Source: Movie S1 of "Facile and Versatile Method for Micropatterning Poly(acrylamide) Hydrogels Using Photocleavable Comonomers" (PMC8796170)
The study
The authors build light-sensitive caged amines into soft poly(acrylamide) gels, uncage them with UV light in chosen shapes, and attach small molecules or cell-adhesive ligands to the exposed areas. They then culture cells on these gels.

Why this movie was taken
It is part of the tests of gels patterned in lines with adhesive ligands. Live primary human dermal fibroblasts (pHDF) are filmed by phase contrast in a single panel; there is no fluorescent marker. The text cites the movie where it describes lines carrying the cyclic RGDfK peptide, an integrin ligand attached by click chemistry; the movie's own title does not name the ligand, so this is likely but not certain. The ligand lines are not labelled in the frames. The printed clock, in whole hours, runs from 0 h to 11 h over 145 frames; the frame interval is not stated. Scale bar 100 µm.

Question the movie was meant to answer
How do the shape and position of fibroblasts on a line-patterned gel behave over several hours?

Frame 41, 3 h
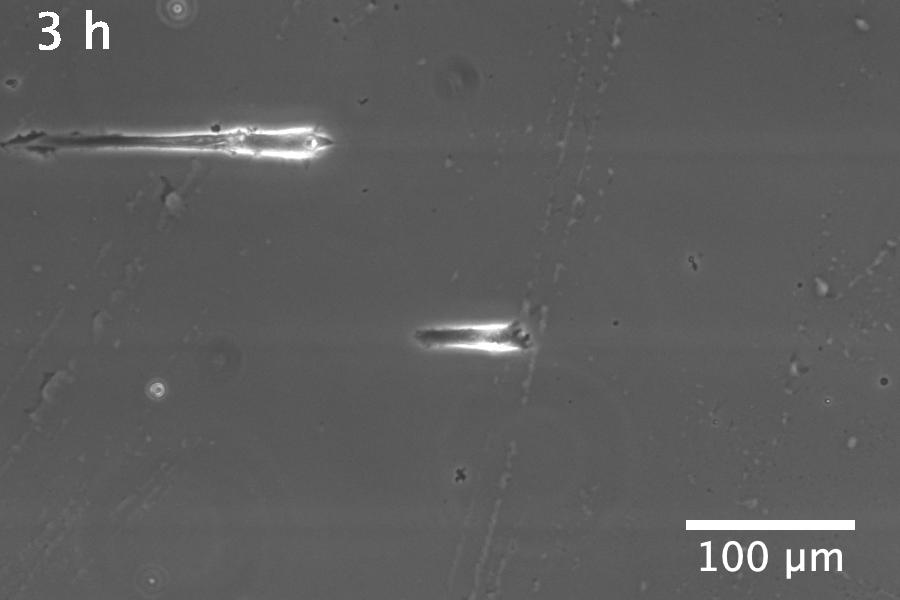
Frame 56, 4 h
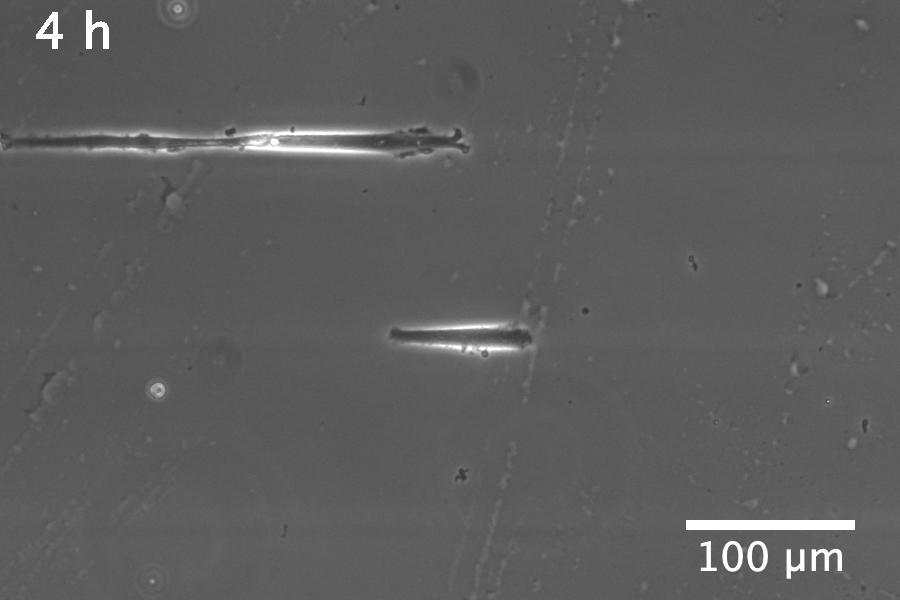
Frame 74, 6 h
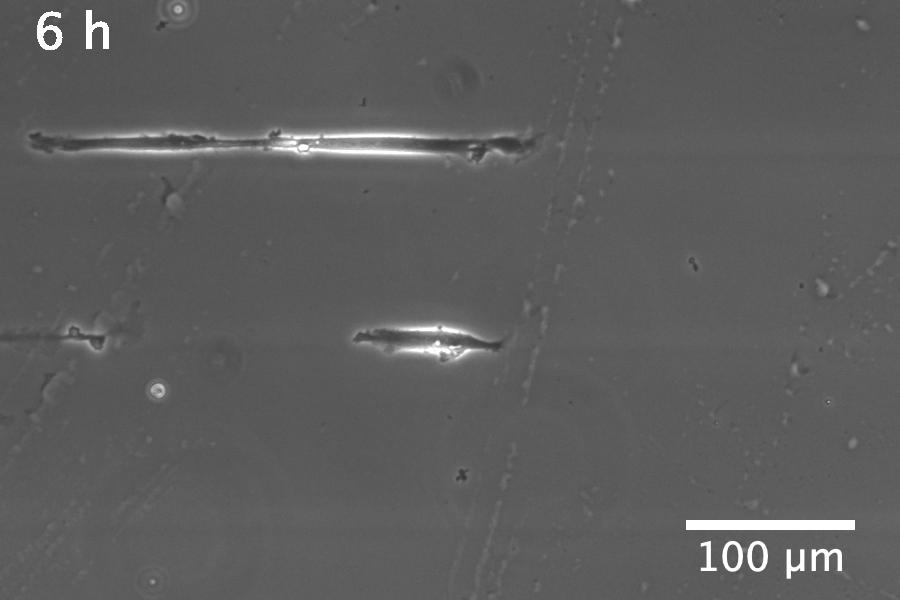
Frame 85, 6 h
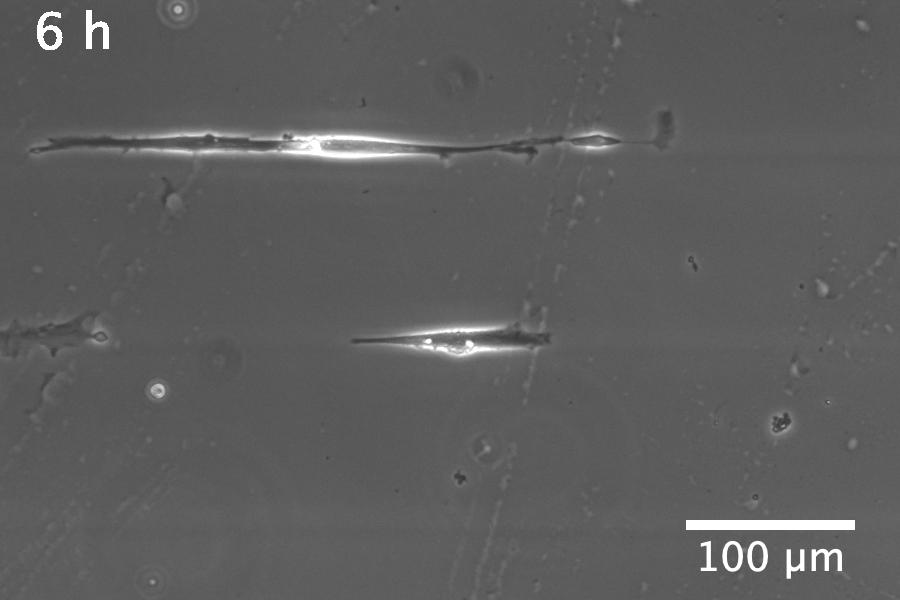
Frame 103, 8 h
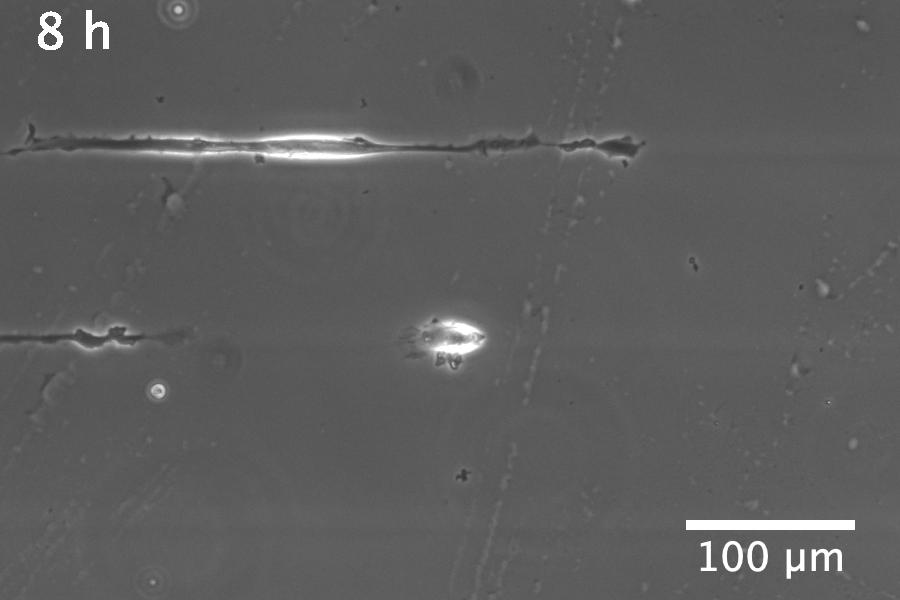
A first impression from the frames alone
The scratch may act as a pinning site, and the cell's long run starts only after its rear frees itself from it. Seen: the cell spans the track in the first frames. In the frame 41 collapse its recoiling end stops close to where the track crosses the line. That end stays near the track, within roughly 15 µm on either side, for most of frames 41-62 and 79-112. At frames 113-117 a spur reaches a mark on the track. At frames 117-124 the cell's rear sits almost exactly on the track. That rear lets go by frame 126, and the cell then travels along the line to the far side of the field. The notes discuss the track only for the single 9 h spur. Inference: the blemish may offer better grip (exposed ligand, adsorbed serum protein or topography), or may locally interrupt the line, so a surface defect rather than cell state could set how long the cell stays. Chance overlap is possible because only one cell meets the track.

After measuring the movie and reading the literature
Scratch does not time the crawling cell's run
One fibroblast kept an end near a scratch-like mark for much of the movie, but it set off almost two hours before leaving the mark and rested as long elsewhere, so ordinary stick-slip crawling explains the movie better than pinning, although a weak grip at the mark cannot be excluded.

What cannot be tested comes first. Nothing here labels ligand or protein on the track, and only one cell body crosses it. The cause of any holding is therefore untested; what follows is about positions.

The reader proposed that a scratch-like track holds the lower fibroblast and that its long run begins only once its rear lets go. The closeness is real; the timing claim is wrong.

What is there. The track's two strands cross the line at about 515 and 540 px. I followed both ends through 145 frames, one every 5 min. The right end recoils at frame 41 to 532 px and then rests at about 532, 504 and 550 px, at all four detection thresholds tried. It is within 15 µm of the track in 59 frames, among the highest of any place on the line. The rear lands on the track at frame 117 and stays 8 frames.

What speaks against pinning. The run starts at frame 103, nearly two hours before the rear leaves at frame 125, and the front advances at about 62 µm per hour. Rests near the track average 9.4 frames (n=5), elsewhere 10.4 (n=9). Two of three right-end recoils from the track end 18-24 µm short of it. Three of 14 abrupt retractions land within 5 µm of a strand, where about two are expected by my estimate. The upper cell meets the same track without extra time there (14 frames; 67% of positions do as well). It also recoils at frame 41, far from its crossing.

What speaks for some grip. The 8-frame stop is twice as long as those just before, though one of 7 frames ends about 61 µm away. During the stop at the track the front slows to 3.0 µm per frame, second slowest of seven stops; during the 7-frame stop it was fastest. Residence of the right end stays high. A weak effect in this one cell is thus possible.

Explanation. The sequence matches stick-slip crawling on narrow lines: stretching, loss of one end, fast retraction, repeated rear release and occasional reversal. The nearest paper I opened is PMC9755580; PMC11062138 reviews it. I infer this from shape and movement, not from adhesions. I put it at about 78%, weak grip at about 15%.

Source. The paper says only that cells elongate and migrate along lines. Figures 4, 5, 6, S2 and S3 do not show this, and the other two movies offer no test.

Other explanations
1. Weak extra grip at the track (ligand, serum protein, topography): about 15%. For: residence, f117 landing, 8-frame stop, slower front during it, spur touching a mark. Against: 2 of 3 recoils do not stop there, resting places differ by up to about 28 µm, upper cell shows no excess, 7-frame stop elsewhere.
2. The track interrupts the adhesive line: about 5%. For: right-strand contrast is low inside the line band; the end rests beside it twice; the upper tip's peaks at f116, f130 and f144 (561, 550, 549 px) stop short of its first strand at 562. Against: the lower cell spans the track for 40 frames; its front crosses at 4.6 µm/frame, within the 4.1-6.75 seen beyond; the upper tip crosses in f75-78.
3. Drift or segmentation artefact: under 2% for the resting places, which survive four thresholds. My first loose mask did make ends appear docked on the strands at 538 and 514 px.
4. Outside disturbance: about 2% for the whole pattern. Both cells recoil at f41, but frame shift is under 0.4 px and background changes by about 0.5 grey level. It could still explain f41 alone.

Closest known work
Nearest opened: PMC9755580 (passages). REF52 fibroblasts on 10 µm RGD stripes extend symmetrically, lose one end, retract fast and go through stick-slip cycles with occasional reversal. Same sequence as here; differs in cell line, nanopatterned surface and no scratch.
PMC11062138 (review, passages): stick-slip friction, ligand-density steps, preference for stronger adhesion, gap crossing. Differs: designed steps.
PMC4886529 (passages): designed PEG barriers; cells reverse or cross and mostly rest within 50 µm of a 19 µm gap. Nearest precedent for rival 2; differs in cell line and deliberate gap.
PMC6941913 (Hennig 2020, stick-slip on lines): tried, not in the open collection, so not read.
A search for scratches on polyacrylamide gels gave no close case. Left as new: nothing shown; only the untested possibility of a weak grip at an accidental mark.

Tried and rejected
Exact docking on the strands: seen with the loose mask, lost with a stricter one. Residue left by the spur: the dark mark is already there in f1-20. Stage jump at f41: none. My own earlier statement that the front does not slow: true when the front is at the track, not true while the rear is held there (3.0 µm/frame). My earlier distance of 24-32 µm for the two later recoils was wrong; it is 24 and 18 µm. The upper tip trace jumps in some frames (f79-90) because the neck is thin, so its residence count is approximate.

